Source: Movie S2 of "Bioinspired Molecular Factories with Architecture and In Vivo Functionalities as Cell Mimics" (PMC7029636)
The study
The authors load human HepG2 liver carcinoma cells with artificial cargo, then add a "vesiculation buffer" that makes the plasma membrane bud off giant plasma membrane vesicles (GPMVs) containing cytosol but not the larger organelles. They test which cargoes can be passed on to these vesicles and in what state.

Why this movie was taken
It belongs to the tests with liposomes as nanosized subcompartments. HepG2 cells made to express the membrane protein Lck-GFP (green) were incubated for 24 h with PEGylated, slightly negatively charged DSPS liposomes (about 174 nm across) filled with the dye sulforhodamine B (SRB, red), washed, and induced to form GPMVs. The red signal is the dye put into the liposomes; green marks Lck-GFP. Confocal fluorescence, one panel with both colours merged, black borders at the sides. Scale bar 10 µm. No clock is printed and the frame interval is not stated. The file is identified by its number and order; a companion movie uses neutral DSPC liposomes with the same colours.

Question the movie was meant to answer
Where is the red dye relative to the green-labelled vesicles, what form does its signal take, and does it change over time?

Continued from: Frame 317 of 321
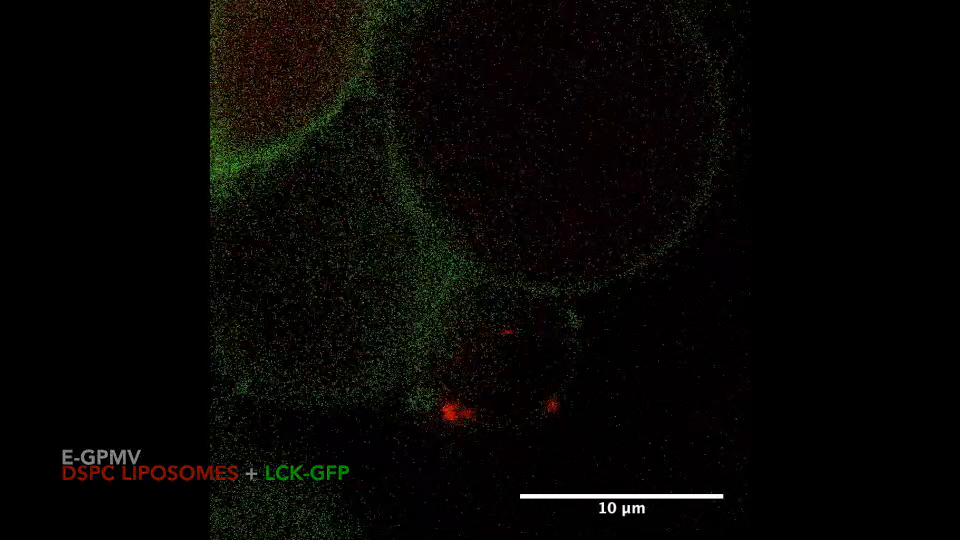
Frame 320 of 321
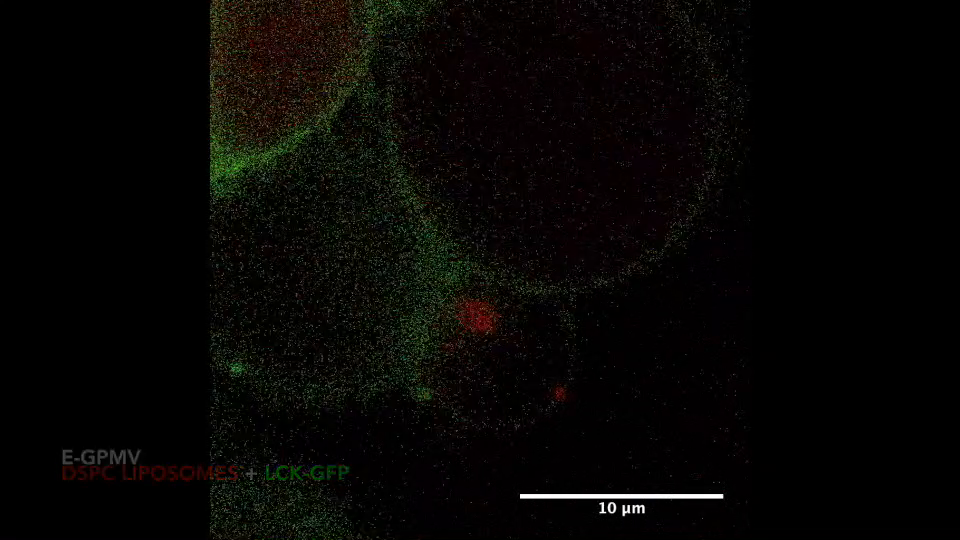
The SRB bodies make one last visible rearrangement, again a single step before the image repeats, and their dye stays localised. The two-lobed body at the small compartment's lower edge and the thin sliver are gone. A dim disc about 2 µm wide now lies beside the contact zone, close to the large vesicle's rim and some 4.8 µm from the lobes' old place. The lumen around it stays mostly dark, so a defocused body again fits better than released dye. The outer-boundary body shifted only about 0.7 µm and remains at the rim, still consistent with slowing or loose attachment at the membrane.

The Lck-GFP patch that lay beside the two-lobed body stays near its own place, about 1.5 µm from where the lobes were, only more compact, so that pairing was probably chance or brief contact. The neighbour's rim patch sharpened about 1 µm away, and the one below the large vesicle faded.

To the end, SRB persists as mobile bodies in one compartment and diffuse signal in another, while the large vesicle stays nearly empty. Whether the bodies are liposome clusters or endolysosomes remains unresolved.

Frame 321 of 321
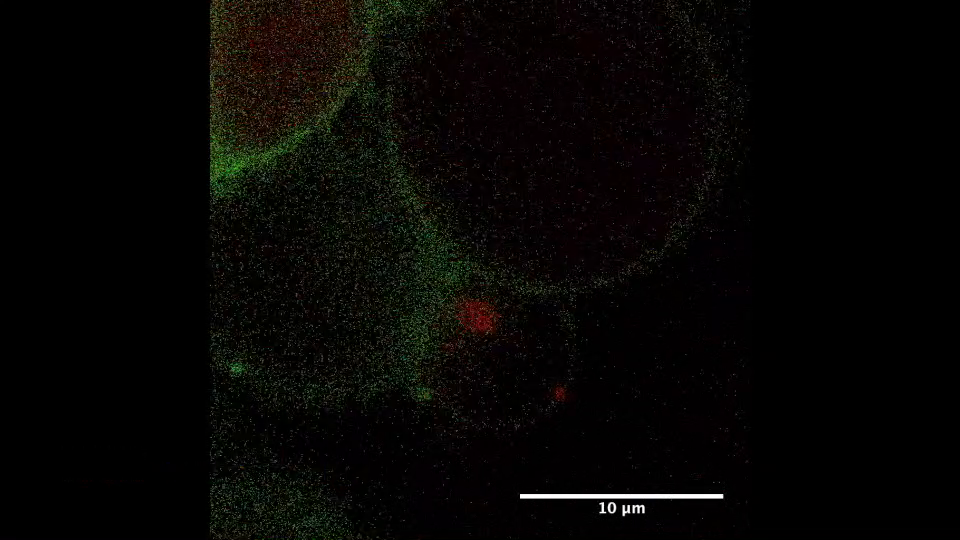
The vesicles and their cargo show no visible change here. The disc-like SRB body beside the contact zone, the small body on the outer boundary and the Lck-GFP patches all keep their places, and only the printed label fades. Because these bodies have otherwise jumped by micrometres between recorded images, this is almost certainly the same image repeated, so the stillness does not mean that they have stopped or attached to membrane.

The movie therefore ends with SRB still concentrated in the small compartment, diffuse in the upper neighbour and nearly absent from the large vesicle. That suggests the vesicles received cargo unequally, probably before recording began, since no transfer was seen. The mobile bodies show that some dye stays packaged, but not whether it remains in intact liposomes or in endolysosomes. The diffuse signal could be free dye or unresolved single liposomes.

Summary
Lck-GFP marks plasma membrane that has swollen into rounded, closely packed compartments. Vesiculation buffers are known to free membrane from the cortex so that blebs fill with cytosol; this had happened before frame 1, and detachment from cells is not shown. SRB is already unequally distributed at frame 1: concentrated bodies in a small, faintly rimmed compartment about 8 µm across, diffuse signal in the upper neighbour, and almost none in the largest vesicle.

That pattern persists to frame 321, through 75 recorded images that are each repeated for a few frames. Most bodies rearrange at every new image (frames 6, 10, 49), smear during scanning (75, 100) and alternate with dim discs (140, 221, 312, 320), probably by Brownian motion in a fluid lumen and in and out of focus. Haze in the small compartment falls rather than rises, so substantial dye release is unsupported. The upper neighbour's diffuse SRB declines slowly by about 20%, together with its Lck-GFP, as bleaching would produce. Bodies reach the large vesicle's rim (160–168, 293), but none is seen entering. One small body is held on the lower outer rim (151–197). Lck-GFP patches slide along rims in both directions (10–49, 79–96, 143–156, 233–284), while the compartments hold still. Without a clock, no speeds can be given.

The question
Partly answered. SRB occurs as mobile bodies mostly within the small compartment's faint Lck-GFP outline (frames 1, 75, 181, 312) and as diffuse signal in the upper neighbour, while the largest vesicle stays nearly empty. The bodies' positions and focus change constantly, but the distribution among compartments does not (1 versus 321), and no transfer is seen. Full enclosure is unproven: blurred SRB also appears below the faint outline (181, 262), one body straddles the rim, and a few SRB spots appear in the medium outside (53, 216, 224, 228). The movie cannot distinguish intact liposome clusters from dye-filled endolysosomes, or free dye from unresolved single liposomes. Its label names DSPC liposomes, and the next file is labelled DSPS and the one after it polymersomes, so the files are listed one place out of step with their captions; this is almost certainly the neutral DSPC experiment and should not be used to judge DSPS. In the file labelled DSPS, SRB spots are likewise concentrated in one vesicle beside nearly empty ones.

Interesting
First, adjacent compartments carry SRB in different forms (all frames shown). They may derive from cells that differed in uptake or dye release. The difference is clear; its cause is uncertain. Label liposome lipid and lumen separately, add LAMP1 or LysoTracker, and use fluorescence correlation spectroscopy on the diffuse signal.

Second, most bodies wander freely, but one stays on the lower outer rim in eleven successive images (151–197), shifting up to 2.8 µm along it while its radial position varies by only about 0.15 µm; similar behaviour recurs early and late (1–30, 288–321). Hydrodynamic slowing alone would not hold it at one radius, so attachment to fluid membrane is likelier. Confidence is moderate, because identity between images is assumed, and the side of the membrane is unknown. Fast three-dimensional tracking with timestamps would test it; quenching or washing off outside dye would show the side, and ATP depletion would test for active transport among the free bodies.

Third, Lck-GFP patches pass through successive positions over about 2–5 µm along rims, in opposite senses on one rim (10–49, 79–96) and with a reversal on another (263–284). This fits folds or attached vesicles diffusing over membrane without a cortex, and argues against rotation of whole vesicles or steady transport. Confidence is moderate, as two patches can share a rim (246) and may enter focus separately. Rapid z-stacks with a second membrane dye and an actin marker would distinguish folds, vesicles and cortical remnants.

